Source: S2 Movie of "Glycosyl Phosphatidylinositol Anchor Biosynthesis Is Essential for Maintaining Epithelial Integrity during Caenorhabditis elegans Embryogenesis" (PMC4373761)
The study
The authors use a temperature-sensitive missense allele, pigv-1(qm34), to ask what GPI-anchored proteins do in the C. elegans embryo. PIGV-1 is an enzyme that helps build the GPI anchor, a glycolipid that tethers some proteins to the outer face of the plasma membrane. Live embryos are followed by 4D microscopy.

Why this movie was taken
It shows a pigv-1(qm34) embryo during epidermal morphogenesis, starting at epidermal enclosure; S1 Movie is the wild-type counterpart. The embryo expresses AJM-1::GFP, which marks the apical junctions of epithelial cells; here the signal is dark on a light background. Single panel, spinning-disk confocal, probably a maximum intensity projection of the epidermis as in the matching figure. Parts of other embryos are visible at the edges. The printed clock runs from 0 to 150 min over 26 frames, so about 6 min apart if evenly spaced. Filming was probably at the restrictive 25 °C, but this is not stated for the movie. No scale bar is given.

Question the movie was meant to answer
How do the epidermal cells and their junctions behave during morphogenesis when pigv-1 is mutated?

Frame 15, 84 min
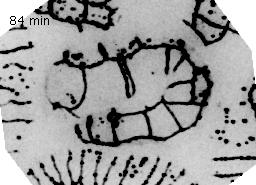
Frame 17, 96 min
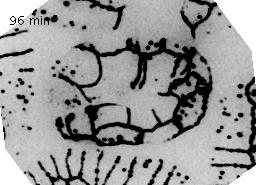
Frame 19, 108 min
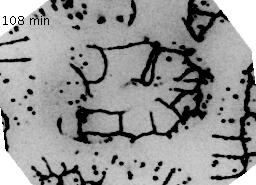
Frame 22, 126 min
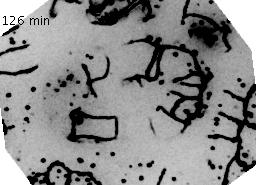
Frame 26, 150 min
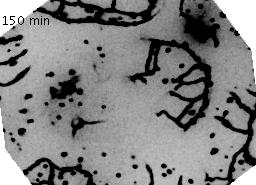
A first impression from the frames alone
Head junctions are lost in order, from the dorsal border toward the ventral branch, and do not return. Seen: the outer head border runs nearly unbroken at 108 min, is interrupted at 114 min and survives as a stub beside the doubled border. The curved arm of the branched head junction then shortens from its dorsal end (126-138 min), beads at 144 min and is nearly gone at 150 min. The doubled border one cell away stays strong throughout. The tail borders come back at 132 min, but these do not. Inference: an ordered front could mean a spreading local failure of the head epidermis, with recoil or disassembly. The same order would arise if the head rolled or sank progressively out of the imaged planes. It begins as the embryo stops gaining length, so it is the best candidate for where the tissue fails, but no breach is visible.

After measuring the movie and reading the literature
Head cell borders fade after head rupture
In one mutant worm embryo the outlines of the head skin cells drop out of view over about 30 minutes, after a head rupture that the authors already marked; whether the outlines are destroyed or only slip out of the imaged layer cannot be told from this movie.

The deciding test, looking for the missing borders in the original z-stack, cannot be run, and the best substitute did not favour my leading reading. This report therefore rests on one embryo and leaves the cause open.

A pigv-1 mutant embryo closes its skin imperfectly, elongates, and ruptures at the head. The first reader noticed head borders vanishing in order and suggested a front of tissue failure or a head leaving focus.

The disappearance is real. The outer head border is complete to 108 min and at 12% by 132; the curved arm shortens from its outer end between 126 and 138 and is faint beads at 144. The doubled border behind stays saturated in all eight frames. Bleaching and display scaling do not explain this.

Several details fail. Both borders return once, at 120 min. The arm reaches half loss at 126, before the outer border at 132, so a strict order holds only along the arm and for near-complete loss. The tail is not a clean control: after recovering at 132 it falls from 249 to 113 pixels. And a breach is visible: spots ahead of the head from about 96 min grow into the clump that Figure 5A circles, in this embryo, as the rupture. The head also draws back by roughly 9 µm, mostly before the borders fade. Leakage and withdrawal thus come first, which argues against the fading being where failure begins.

Are the lines hidden or destroyed? A shared depth change predicts that head and tail lines fluctuate together. They decline together (r=0.90), but step changes do not agree reliably (r=0.55, p=0.20; 0.17 at a stricter threshold; outer border against tail -0.68). The middle of the tail also goes before its tip, so a simple tilt does not fit, and sharp puncta beside the vanished arm stay in view. For hiding, the borders return at 120, wild-type borders enter and leave view as the embryo rolls, and tail lines are also lost. I put leaving the imaged layer at about 50% and true junction loss after rupture at about 38%.

None of the three other movies shows the ordered loss. The one other mutant keeps an anterior border to the end, although borders near leaked cells fragment late; it carries a different marker. AJM-1 is normally placed in unruptured mutants (S6 Fig), and was normal before rupture in noah-1 embryos.

The rupture is the source paper's own result. What remains is an undescribed sequence in one embryo, of unresolved cause.

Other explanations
1. Real loss of AJM-1 from head borders of torn or dying cells after rupture, about 38%. For: thinning and beading, co-moving puncta still visible, closeness to the rupture, weak coupling to the tail, and fragmentation of borders near leaked cells late in S4 (line length in a fixed head-half box 456 px at frame 48, 185 px at frame 81; this crude count also includes vesicles). Against: return at 120, intact doubled border, an anterior border surviving to the end in S4, tail lines also lost. Untested: no membrane or cytoplasmic marker.
2. An ordered front that initiates the rupture, about 5%. Against: leakage spots come 18-36 min before any border loss counts as lasting or before the first dip at 114; no widening between arm and doubled border; the half-loss order is reversed.
3. Ordinary rolling with no link to rupture, about 5%. Wild type shows borders entering and leaving, but its head stays against the shell and its head network returns.
4. Bleaching or display scaling, about 2%.

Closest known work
Nearest: PMC4373761 (opened), the source paper. Same embryo, same anterior rupture. Left over: the timing and sequence of head border disappearance, seen in 1 embryo and with cause unresolved.
PMC13015541 (opened, passages): pac-1; lgl-1 embryos rupture in elongation with expulsion of internal cells and mislocalised junctions; no ordered head loss in the passages read.
PMC5769628 (opened, passages): noah-1 embryos rupture, with AJM-1::GFP normal before rupture; junction state after rupture not given in the passages read.
PMC8551626 (opened, passages): altered AJM-1/DLG-1 expression and laser-cut body retraction; not spontaneous rupture.
PMC4395870 (opened, passages): the pharynx pulls the anterior epidermis inward; a possible, untested source of head withdrawal.

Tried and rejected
Head-tail coupling as evidence for a depth change: raw r=0.90 did not survive differencing, detrending or the stricter threshold, so I withdraw it as support. Display scaling or bleaching: rejected. Anterior haze as leakage clock: same fall in wild type, dropped. Recoil between arm and doubled border: distance constant, rejected. Line blur as a defocus test: last lines are thin, indecisive in a projection. S4 as replicate: ruptures, no ordered loss, but late border fragmentation.

